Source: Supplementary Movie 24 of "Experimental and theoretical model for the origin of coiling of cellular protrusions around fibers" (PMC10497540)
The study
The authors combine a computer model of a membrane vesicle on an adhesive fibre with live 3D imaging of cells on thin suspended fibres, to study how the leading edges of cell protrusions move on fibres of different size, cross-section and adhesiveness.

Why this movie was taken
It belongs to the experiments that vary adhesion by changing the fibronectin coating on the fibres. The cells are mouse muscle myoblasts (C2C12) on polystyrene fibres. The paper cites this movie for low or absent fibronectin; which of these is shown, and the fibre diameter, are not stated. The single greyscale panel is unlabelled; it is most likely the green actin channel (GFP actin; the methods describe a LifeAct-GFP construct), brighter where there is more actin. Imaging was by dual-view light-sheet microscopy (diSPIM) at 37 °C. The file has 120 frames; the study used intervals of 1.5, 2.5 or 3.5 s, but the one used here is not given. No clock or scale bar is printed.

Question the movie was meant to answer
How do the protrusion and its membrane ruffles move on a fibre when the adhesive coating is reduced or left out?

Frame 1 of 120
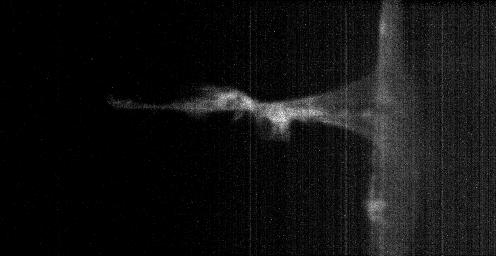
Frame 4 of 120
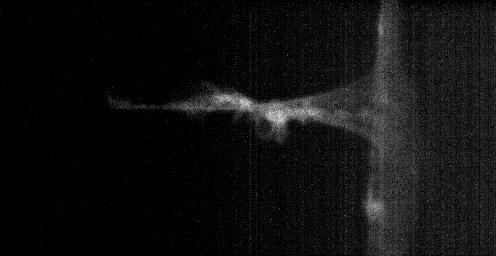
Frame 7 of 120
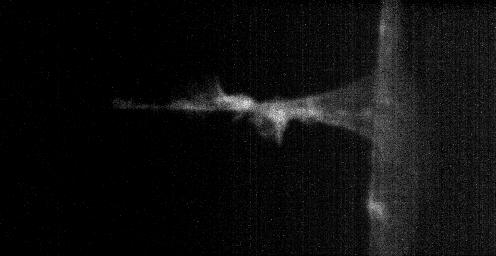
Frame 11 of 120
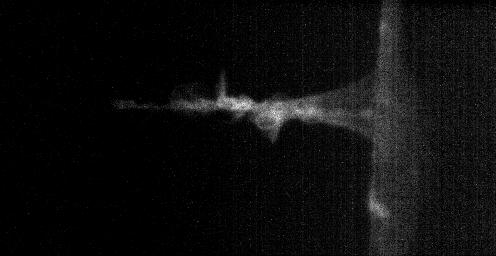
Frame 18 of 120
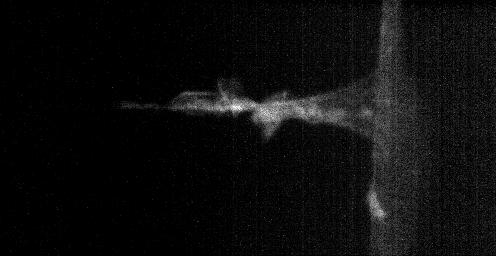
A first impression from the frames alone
The two ruffle zones lie on opposite sides of the fibre and swap sides in the same window. Seen: from about frame 1 to 28 the tipward zone projects mainly on one side and the zone nearer the cell body mainly on the other. Between about frames 28 and 41 both reverse: the tipward sheet opens on the opposite side, and the zone nearer the body grows its main projection on its formerly quiet side. This arrangement mostly holds to about frame 111, although the inner zone carries sheets on both sides around frames 41-52. The inner zone then flips again (113-120) while the tipward zone does not. Inference: a single sheet or cortex wound about half a turn between the zones could turn as a unit and produce the paired swap. The later uncoupled flip suggests the zones can also turn or ruffle independently. The notes treat each exchange separately and do not describe this phase relation. One switch followed by a long dwell argues against steady spinning. Two independent ruffles flipping together by chance remains possible.

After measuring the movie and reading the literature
Two ruffle zones change sides; link unproven
In one cell on a thin fibre, two patches of rippling membrane that begin on opposite sides both change sides once during the first part of the movie, but one begins earlier and later flips alone, so the film cannot show that they turn as one twisted sheet.

The deciding tests, ruffle angle in 3D and repeats in many cells, cannot be run here. What follows rests on one cell, one view and three side reversals.

A muscle precursor cell sends a protrusion along a thin fibre; a check gives 1 µg/mL fibronectin and 200 nm. Two ruffle zones flank a narrow waist. The reader saw them begin on opposite sides, exchange sides together and stay, and suggested one sheet wound half a turn.

The sides are real. The tipward zone goes from about +0.85 to about -0.7 in side asymmetry, the inner zone from about -0.75 to about +0.8, and the inner zone flips again after frame 114 while the tip does not. Movie jumps and a moving field do not account for it.

The shared window is partly right. Over 300 choices of measuring window, the midpoints overlap (tip frame 30, inner frame 23.5) and so do the ends. The starts do not: the inner zone leads by 12 frames in 300 of 300 pairs. So two of three reversals overlap and one does not. Two unrelated reversals would fall within 7 frames of each other in about 11% of cases, and a circular-shift test of the whole traces gives p = 0.067. This neither shows nor excludes a link.

The form of the change differs between zones. At the tip, the upper sheet's rim comes down to the fibre and a veil appears below, as a sheet sweeping round would do. In the inner zone, lobes stand on both sides together for about 31 frames, against none in the tip zone, and the new one lies nearer the cell body. That speaks against one sheet turning rigidly. Against my own reading are the overlapping midpoints, the strong anticorrelation, an oblique band across the inner zone and a waist that shifts about 4 pixels in the tip's direction. Rotation of so thin a waist could not be seen anyway.

I favour ordinary local ruffling and coiling in each zone (about 60%), with loose coupling at about 22% and a single turning sheet at about 12%.

The source paper already reports rotating ruffles, both senses at once, and lower persistence at low fibronectin. None of five other movies offers a comparable two-zone side view. Spiralling ruffles and coiling cycles on suspended fibres are known, and filopodia can twist. Searches returned no account of the side relation between two zones, but from one cell it remains a lead of low interest.

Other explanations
1) Loose coupling of the zones (shared tension, torque or partial winding): about 22%. For: overlapping midpoints, strong anticorrelation. Against: one event, shift p = 0.067; two unrelated reversals placed uniformly would fall within 7 frames in 11% of cases and within 14 in 22%; late flip uncoupled.
2) One sheet wound half a turn turning as a unit: about 12%. For: opposite start, overlapping midpoints, some movement at the waist. Against: 12-frame earlier start of the inner zone, two inner lobes together for 31 frames, inner-only flip. Not excluded, because a core a few pixels wide hides rotation at the waist and there is no depth.
3) Drift, stage roll, focus or splice: about 2%. Against: checks.
4) Depth effects of a single view, with sheets pointing towards or away from the viewer: about 4%.

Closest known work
Nearest: PMC10497540 (source, opened): ruffles coil round fibres, several at once, in both senses, less persistently at low fibronectin. Left as new: only that, in one cell, two axial zones start on opposite sides and reverse in overlapping windows; no link shown.
PMC7374753 (opened, passages): ruffles on suspended-fibre cells 'spiraled about the fiber axis'; no zone comparison.
PMC9982589 (opened, passages): base-fibre and protrusive-fibre assay with coiling cycles at the tip; measures coil width, not side.
PMC8960877 (opened, passages): filopodia rotate and coil by twist in the actin shaft; different structure.
PMC3305346 (opened, passages): Dictyostelium protrusions move back along roughly alternating sides; no fibre.

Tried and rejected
My first draft said the zones change at different times: too strong. A check shows overlapping midpoints and ends, and only a different start. It also called the waist steady: withdrawn, the waist centroid moves about 4 px by frame 30. Base web and axis show no turn, but would miss rotation of a symmetric web, and no positive case was available. Angle-time maps of Movies 19, 20 and 22 were discarded, as overlaid tracks contaminate them. The -0.87 correlation is not evidence of coupling, since each trace has about one slow reversal.

